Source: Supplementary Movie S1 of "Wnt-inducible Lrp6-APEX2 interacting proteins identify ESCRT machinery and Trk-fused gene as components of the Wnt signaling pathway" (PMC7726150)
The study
The authors fuse Lrp6 to the peroxidase APEX2 to biotin-label and identify proteins near the receptor at set times after Wnt3a treatment of cultured human cells, and test one candidate in cell lines and Xenopus embryos.

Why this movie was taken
It is a supporting observation on where Lrp6 is in living cells, made with a different construct, Lrp6-eGFP (green), transfected into SW480 human colon cancer cells. SW480 cells carry a mutation in the tumour suppressor APC, which activates Wnt signalling; in SW480APC cells, APC has been restored. Labels in the frames place SW480APC on the left and SW480 on the right. Only the green channel is shown, collected with Apotome.2 optical sectioning. No clock or scale bar is visible in the two frames checked, and frame interval and duration are not stated; of 84 video frames only about 34 are distinct.

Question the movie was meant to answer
Where in the cell is Lrp6-eGFP, how does it behave over time, and does this differ between SW480 cells with and without restored APC?

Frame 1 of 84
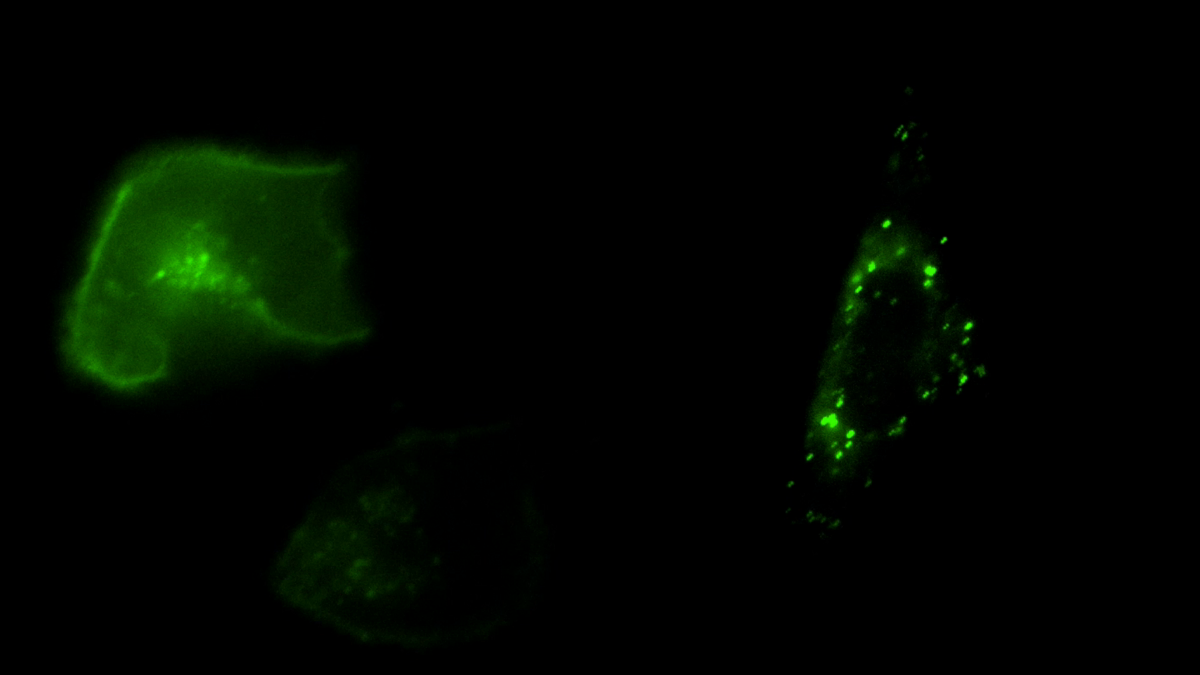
Lrp6 is a single-pass membrane receptor that is made in the ER, passes through the Golgi and reaches the plasma membrane, where Wnt joins it to Frizzled. In other work, the activated receptor clusters, recruits Axin and is endocytosed, which restrains the destruction complex that degrades β-catenin. APC is part of that complex, so β-catenin signalling stays on in SW480 cells without Wnt. The movie asks whether APC status also affects where the receptor resides and how it moves.

At the start, Lrp6-eGFP is distributed differently in the two lines. The brighter SW480APC cell carries receptor along a nearly continuous surface outline, including its pointed corners and a rounded, probably folded lobe, with a granular central pool that is probably Golgi and endosomes. Its dimmer neighbour shows a faint rim and internal spots, so the pattern persists at lower expression. The SW480 cell instead concentrates Lrp6-eGFP in discrete bright puncta around a dark, probably nuclear, area and out to both tips, with no continuous surface line. These are probably endosomes, multivesicular bodies or lysosomes, although receptor clusters at the membrane are possible. APC loss could favour internalisation, but uneven transfection, focal plane and only three cells leave this open, and one frame cannot show trafficking.

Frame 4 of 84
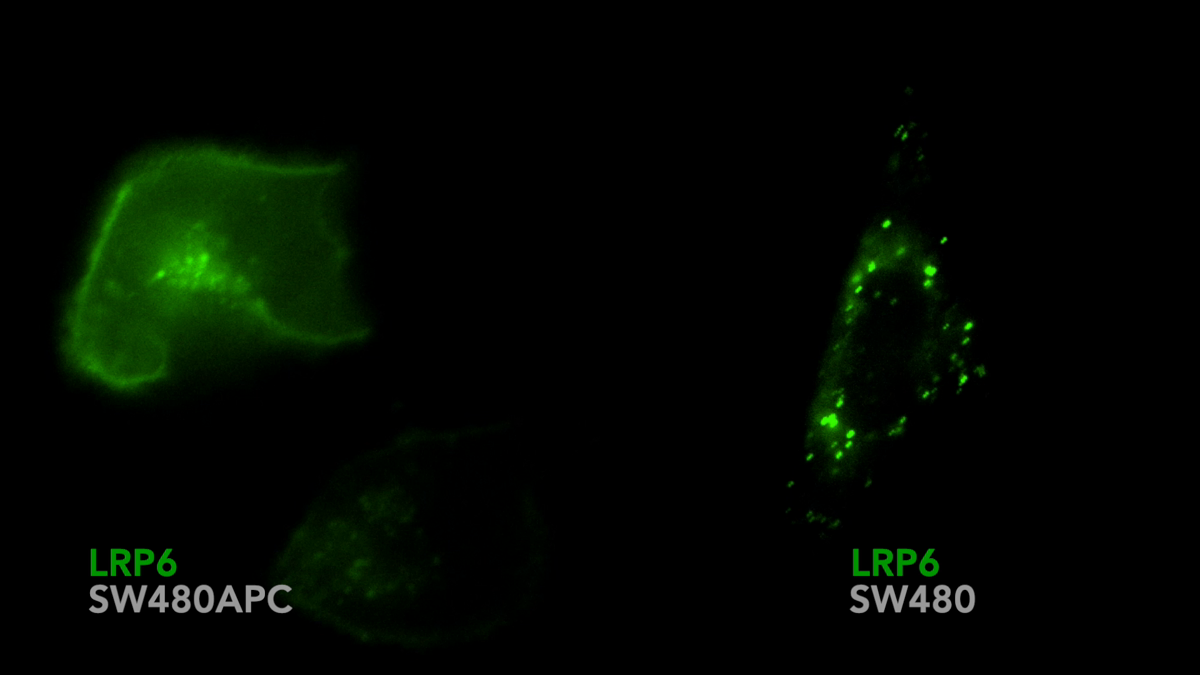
Lrp6-eGFP does not visibly redistribute in either line. The receptor keeps its surface outline and central pool in the SW480APC cells, and every punctum in the SW480 cell stays in place while the cell-line labels appear. This is one image held under the labels, since even small vesicles show no displacement, so it says nothing about whether the receptor-bearing compartments are stationary.

One detail bears on how the SW480 puncta should be read. Many appear as short dashes or twin dots, and about four in five share nearly the same slant, whether they lie at the tips, at the edge or over the nucleus. Vesicles moving independently would not all point one way, so most of this doubling and elongation is probably added by the Apotome reconstruction, and each group may hold fewer compartments than dots. The slant therefore says nothing about the direction in which an endosome travels. Later frames must show displacement before trafficking can be claimed.

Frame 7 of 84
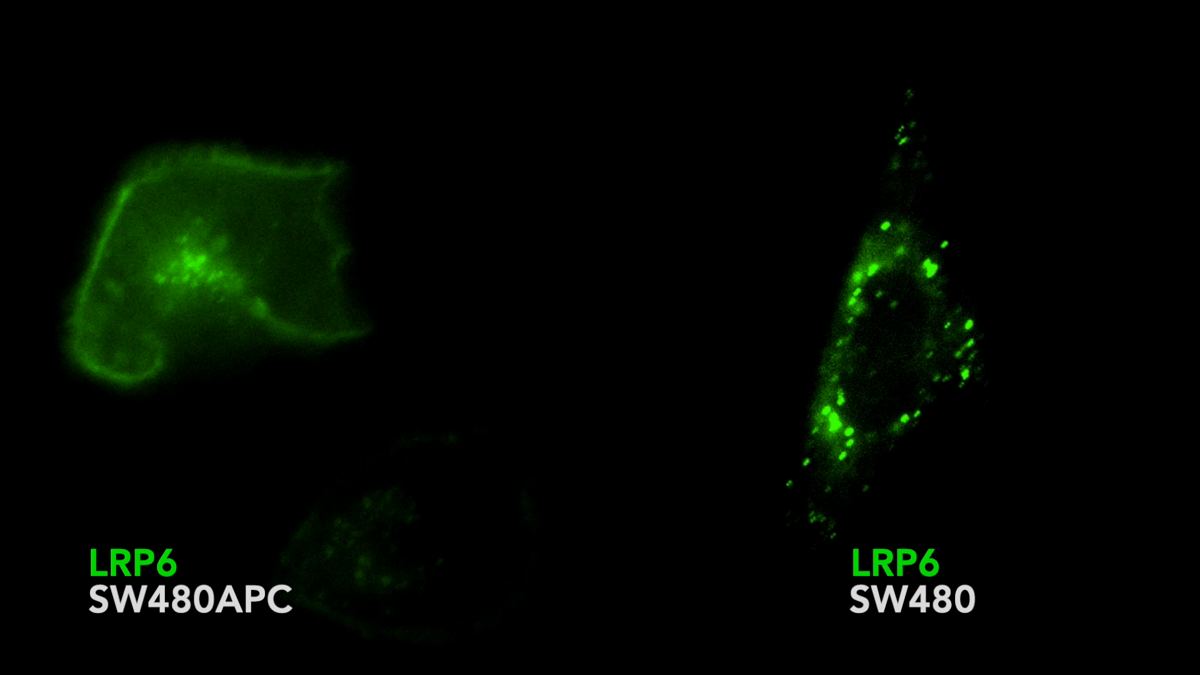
Lrp6-eGFP now shows its first real movement, all between two successive images, the second arriving in this frame. In the SW480 cell, the puncta shift by small, unequal amounts: some beside the nucleus barely move, while those along the lower nuclear side and outer flank are rearranged and the largest cluster becomes more confluent. Differing displacements argue against simple stage drift and fit separate endosomes or lysosomes, some probably moving on microtubules and others tethered, though membrane clusters and slight focus changes remain possible. No fusion can be claimed.

In the brighter SW480APC cell, the granules of the central pool rearrange too, so receptor-bearing vesicles are probably mobile with APC restored, while the surface outline persists. Its concave edge becomes sharper with a small cusp, from either local membrane movement or focus.

The perinuclear haze brightens in SW480 while both SW480APC cells dim; such whole-cell shifts probably reflect focus, bleaching or processing rather than receptor synthesis or loss.

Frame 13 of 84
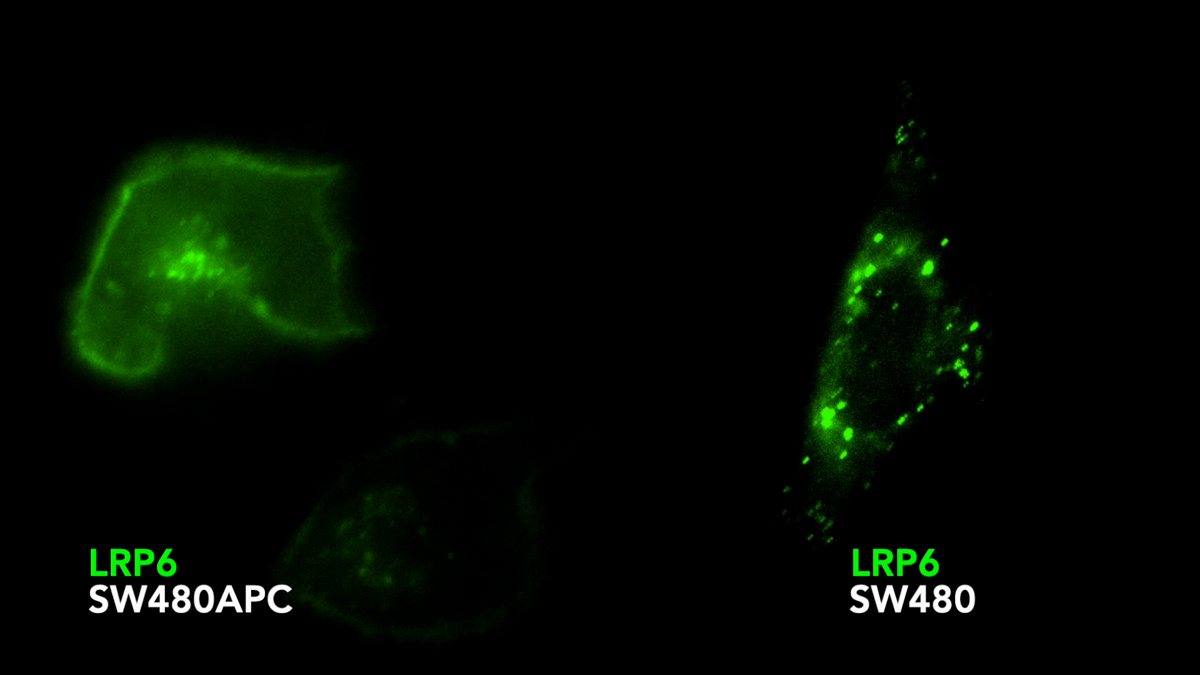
Lrp6-eGFP keeps its contrasting distributions while the SW480 puncta continue to move separately. The punctum near the upper end of the nucleus shifts down toward it, two beneath the nucleus draw apart, and the outer-flank group regroups, whereas several nuclear-side puncta hardly move. Such uncoordinated displacements strengthen the case for individual endosomes or lysosomes, probably alternating between microtubule transport and tethering. Two neighbours beside the large lower cluster now appear as one spot, which could be fusion, overlap or loss of one from focus.

The brighter SW480APC cell begins to retract: the outer side of its rounded lobe draws inward with its receptor rim, while the dimmer cell's outline stays put, so this is local and not stage drift. Its central granules reshuffle without leaving the pool, and a faint round body becomes visible beneath it. The cusp on its concave edge flattens, consistent with transient membrane movement or focus. The dimmer neighbour's rim becomes more continuous, supporting a surface receptor pool at low expression too. Both SW480APC cells brighten, reversing their earlier dimming, so bleaching alone cannot explain those shifts; focus or processing probably contributes.

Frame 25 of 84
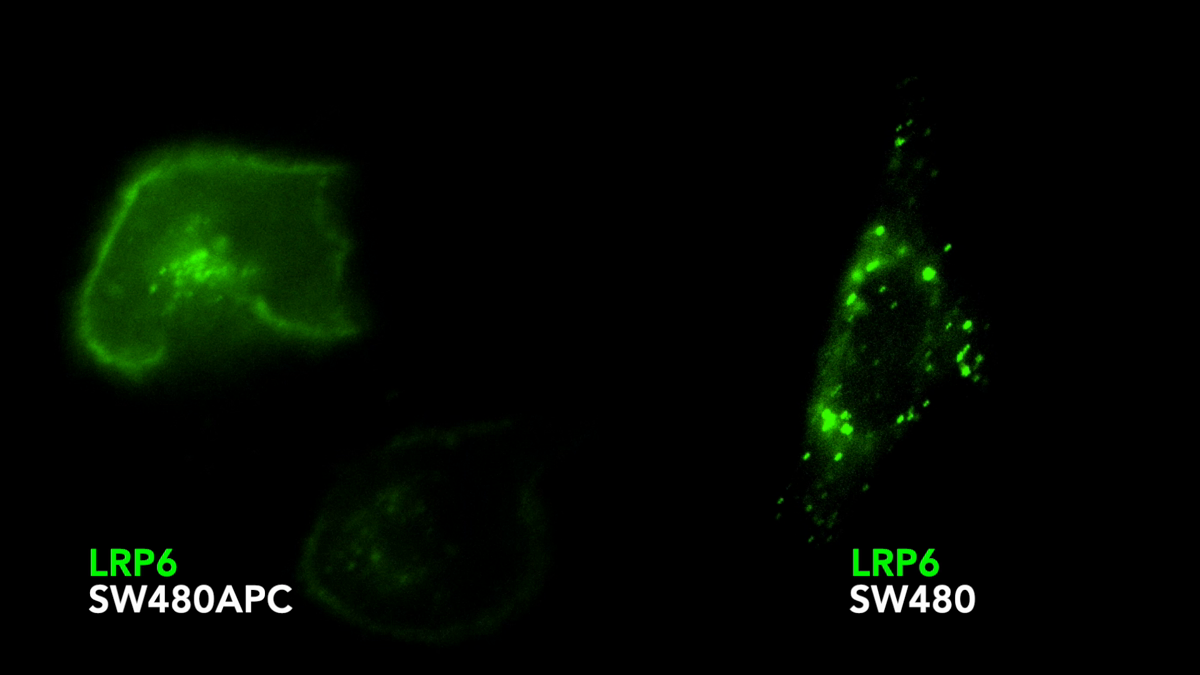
The cells now reshape their edges while Lrp6-eGFP stays in its two contrasting patterns. The dimmer SW480APC cell gives up its pointed left corner late in the interval and becomes rounded there, while its opposite side barely moves. Stage drift cannot explain that, so it probably reflects detachment and actomyosin-driven retraction. The faint receptor rim follows the new contour, as expected of a membrane pool. The brighter cell's outer flank also draws inward gradually, and its concave edge becomes scalloped; its central granules rearrange but remain clustered.

In SW480, two puncta on the upper nuclear flank become one brighter spot, the two beside the large lower cluster converge without merging, and the outer-flank group regroups. A lower-edge punctum separates into neighbouring spots. These events fit endosomal encounters, fusion or fission, but overlap and Apotome splitting of moving vesicles could look the same. Most puncta make only short moves, and no continuous surface rim forms.

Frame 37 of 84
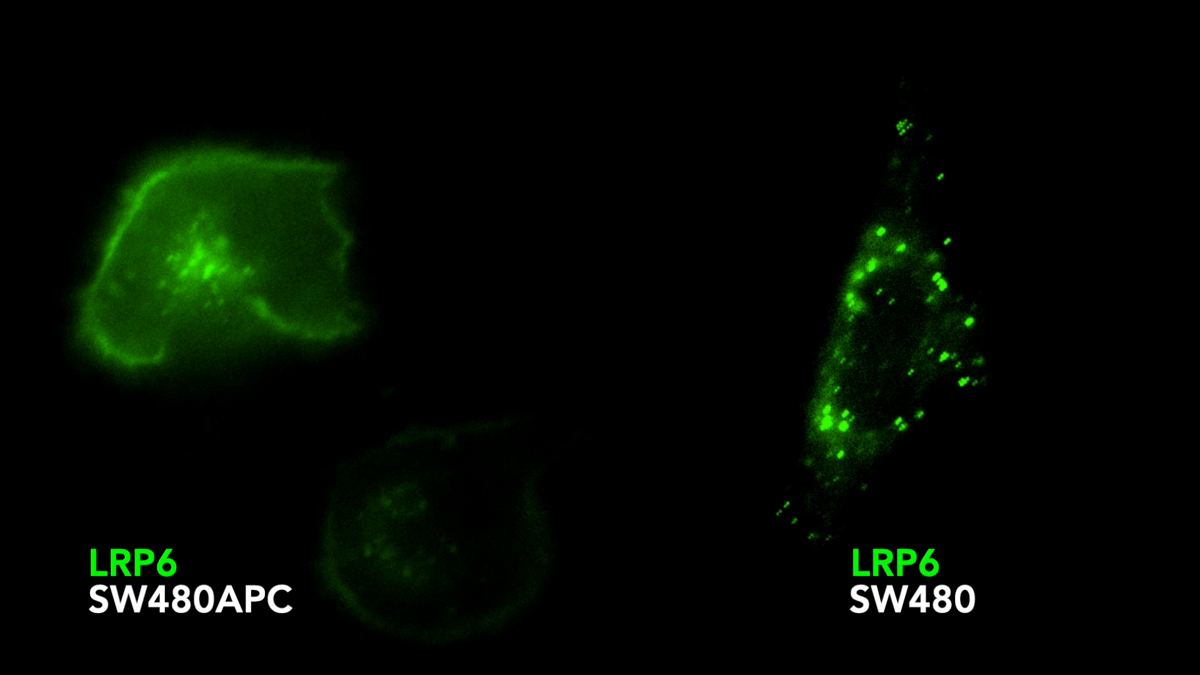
Lrp6-eGFP remains vesicular in SW480, and its compartments now come apart as well as together. The large punctum on the upper outer side of the nucleus first elongates, then resolves into two touching spots, and the large lower cluster also opens into separable spots. This fits endosome fission or the parting of docked vesicles, though Apotome splitting could also contribute. In the outer-flank group, one bright spot appears to move toward the nucleus late in the interval while its neighbours stay peripheral. Below the large cluster, a punctum apparently approaches and then backs away, suggesting bidirectional, probably microtubule-based motion. Puncta along the inner nuclear flank barely move.

The dimmer SW480APC cell keeps drawing in its left flank, now steadily, while the opposite side holds or bulges slightly; its faint receptor rim and internal spots follow, supporting local retraction. In the brighter cell, the granules regroup more tightly around the pool's centre, a pattern consistent with vesicles gathering near the Golgi or centrosome, while the surface receptor outline persists.

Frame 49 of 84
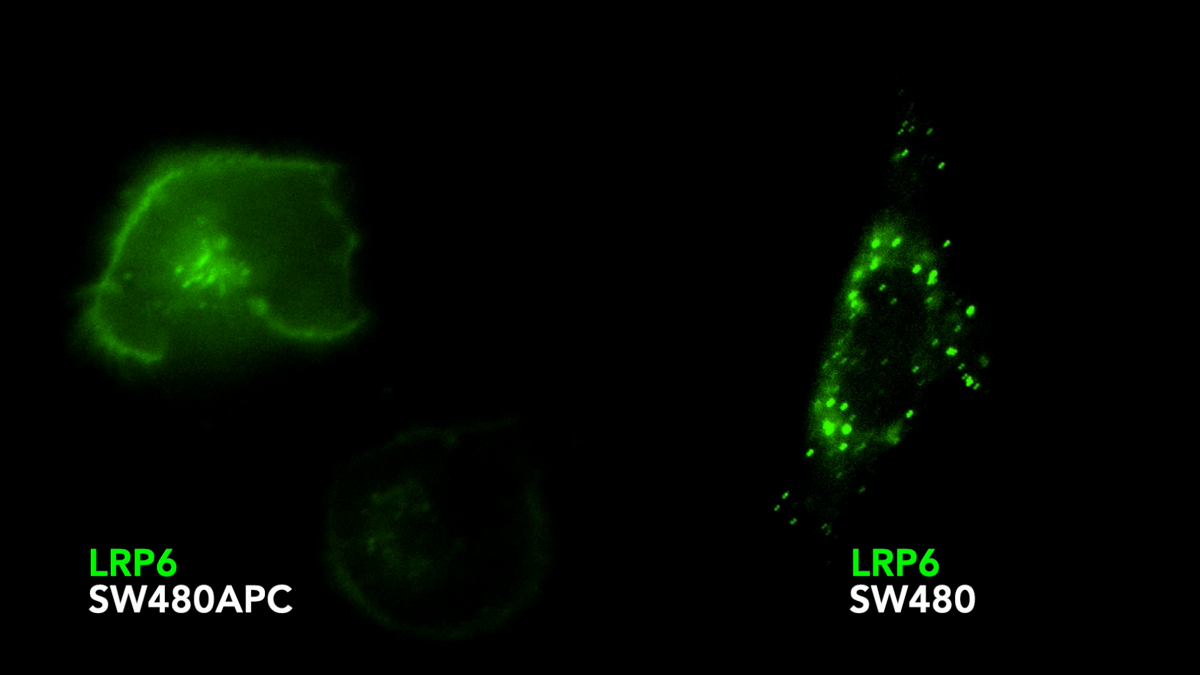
Lrp6-eGFP vesicles keep moving in both lines, with SW480 showing more rearrangement at its periphery. The compact group at the upper tip loosens, and a brighter punctum then lies closer to the nucleus, probably by transport inward, although arrival from another focal plane is possible. Near the lower tip, a punctum becomes prominent and shifts toward the cell body. The pair under the nucleus gives way to one spot and a diffuse patch, more likely defocus than fusion. The touching spots on the upper outer nuclear flank stay closely apposed, so their earlier separation was not lasting fission.

In the brighter SW480APC cell, the outer flank keeps drawing inward, ending with a kink and faint outward projections. These are probably retraction fibres or folds that retain receptor-bearing membrane. Its central granules lose outliers and become more compact, supporting clustering near the Golgi or centrosome. The dimmer neighbour's retraction has nearly stopped, while its rim remains visible. Surface-versus-vesicle contrast between the lines persists.

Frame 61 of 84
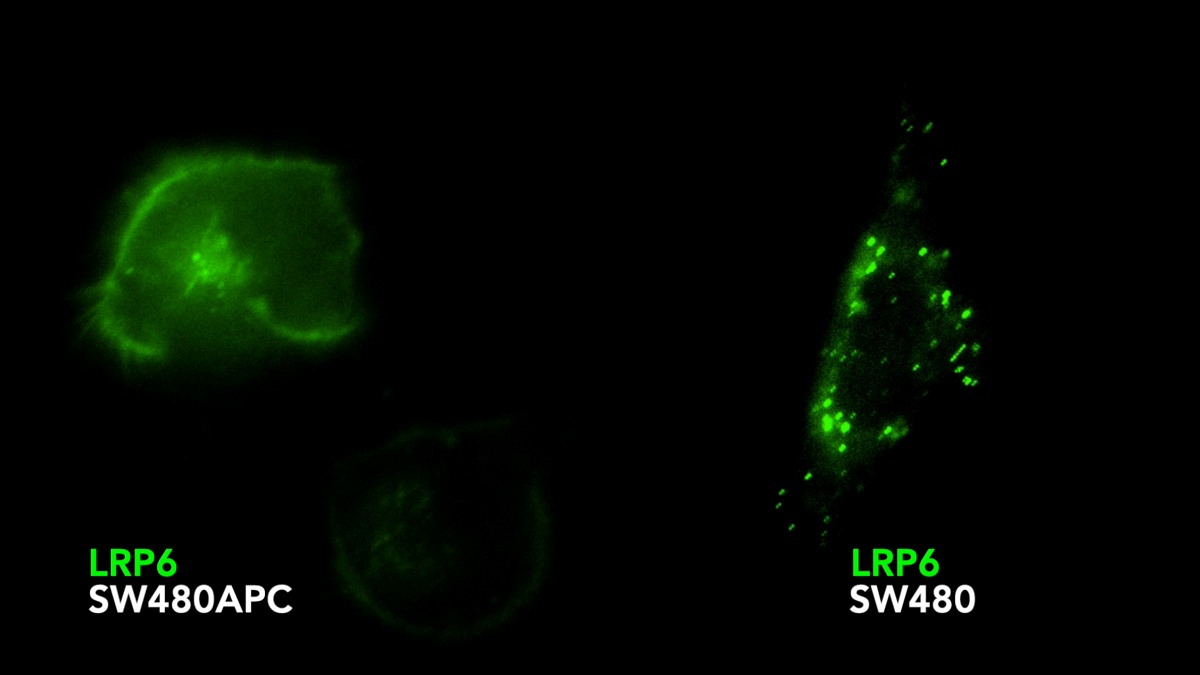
Lrp6-eGFP vesicles in SW480 now make some longer moves that suggest directed traffic. A punctum at the lower outer edge of the nucleus holds still, then late in the interval appears to move along the nuclear margin into the diffuse patch there, much farther than the usual step between images. The upper-tip punctum seems to continue inward and blur at the neck of the process, probably leaving focus. On the outer flank, Lrp6-eGFP forms a straight, beaded line. It is longer than any neighbouring dash but lies along the same slant, so the reconstruction probably contributes; it could be a fast vesicle, aligned vesicles or a tubule, and its direction cannot be taken as a track. Meanwhile the upper outer nuclear pair shifts outward together, so those compartments may be docked.

The brighter SW480APC cell draws its outer flank further inward, and the projections there sharpen into several thin, receptor-bearing spikes. This favours retraction fibres over the folds considered earlier, although filopodia remain possible. A granule just inside this flank comes close to the membrane, so an internal vesicle may be approaching the surface, partly because the edge retracts toward it. A short linear element extends from the central pool; vesicles aligned on a microtubule or a tubular carrier could give this, but its similar slant makes that reading weak. The contrast between the lines persists.

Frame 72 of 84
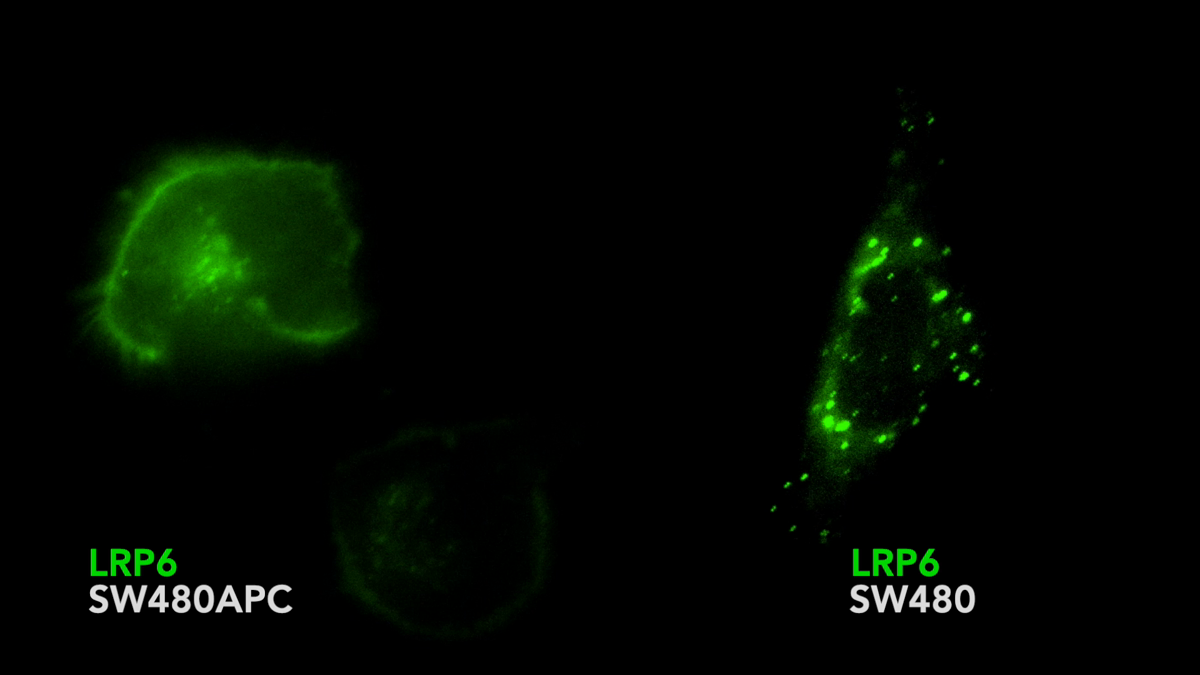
Lrp6-eGFP compartments in SW480 make one more set of moves, then show no change as the labels begin to fade, because this image is held. The beaded line on the outer flank is replaced by separate spots, so it was not a stable tubule. Meanwhile two puncta that had lined up along the inner upper flank of the nucleus are joined into a long, slightly curved streak along the nuclear margin. Its length and curvature exceed the short slanted dashes elsewhere, so it probably reflects a real structure: an endosomal tubule, aligned vesicles or a vesicle caught moving. Its persistence in a held image does not prove stability.

The upper outer pair becomes one elongated spot, consistent with docking or fusion, and a small spot disappears between the large lower clusters, perhaps by fusion or overlap. New puncta line the lower outer nuclear edge, either leaving the neighbouring patch or entering focus.

In the brighter SW480APC cell, the linear element disappears and the central granules rearrange, while the surface outline persists and its flank keeps its spikes. With APC restored, vesicles still move, so what separates these cells is the surface receptor pool.

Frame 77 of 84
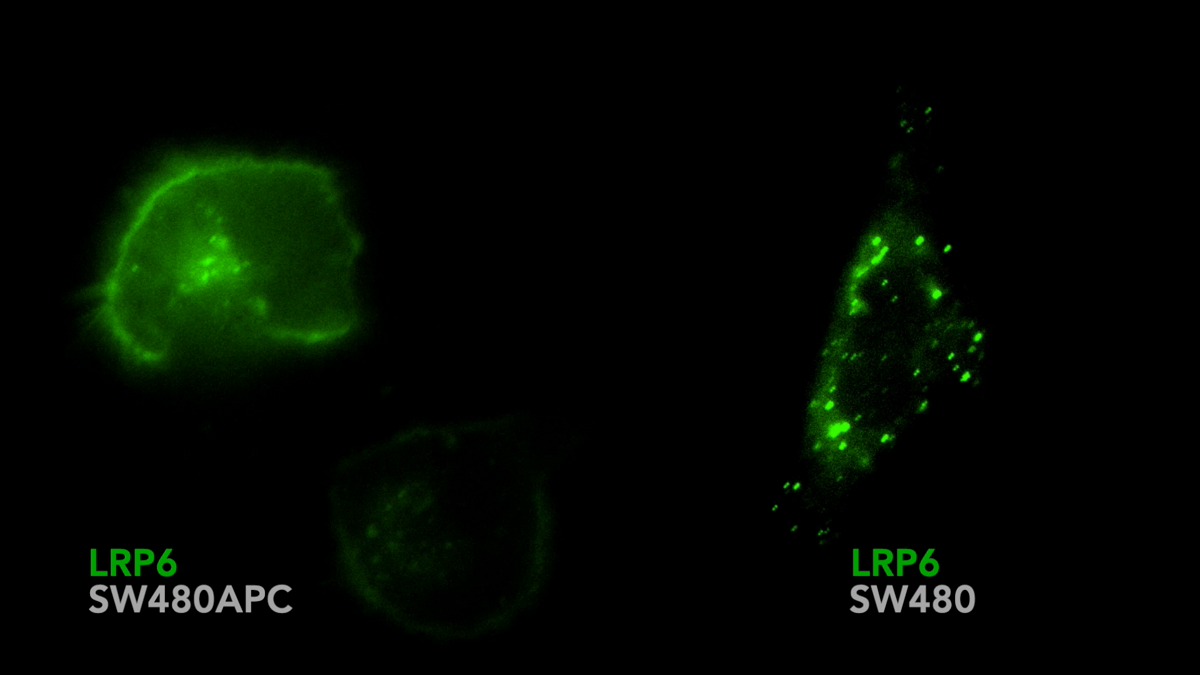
Lrp6-eGFP makes one more rearrangement in both lines at the start of this interval and is then held while the labels fade.

In SW480, the two large lower clusters close into one bilobed body, reversing their earlier separation, so docking is more likely than completed fusion. A lower-tip punctum joins its neighbour, two on the lower outer nuclear edge become one, and the outer flank regroups around a faint beaded arc, perhaps another moving vesicle. The streak along the inner nuclear margin persists, shorter and more segmented, in a genuinely new image. This favours a tubule or aligned vesicles over one fast vesicle.

In the brighter SW480APC cell, the granule that had come close to the outer flank now lies farther inward again. Because it was inside the cell before it neared the membrane, this looks like back-and-forth vesicle movement and is no evidence of fresh uptake from the surface. The central granules regroup. Both SW480APC cells retain their receptor rims, which SW480 still lacks.

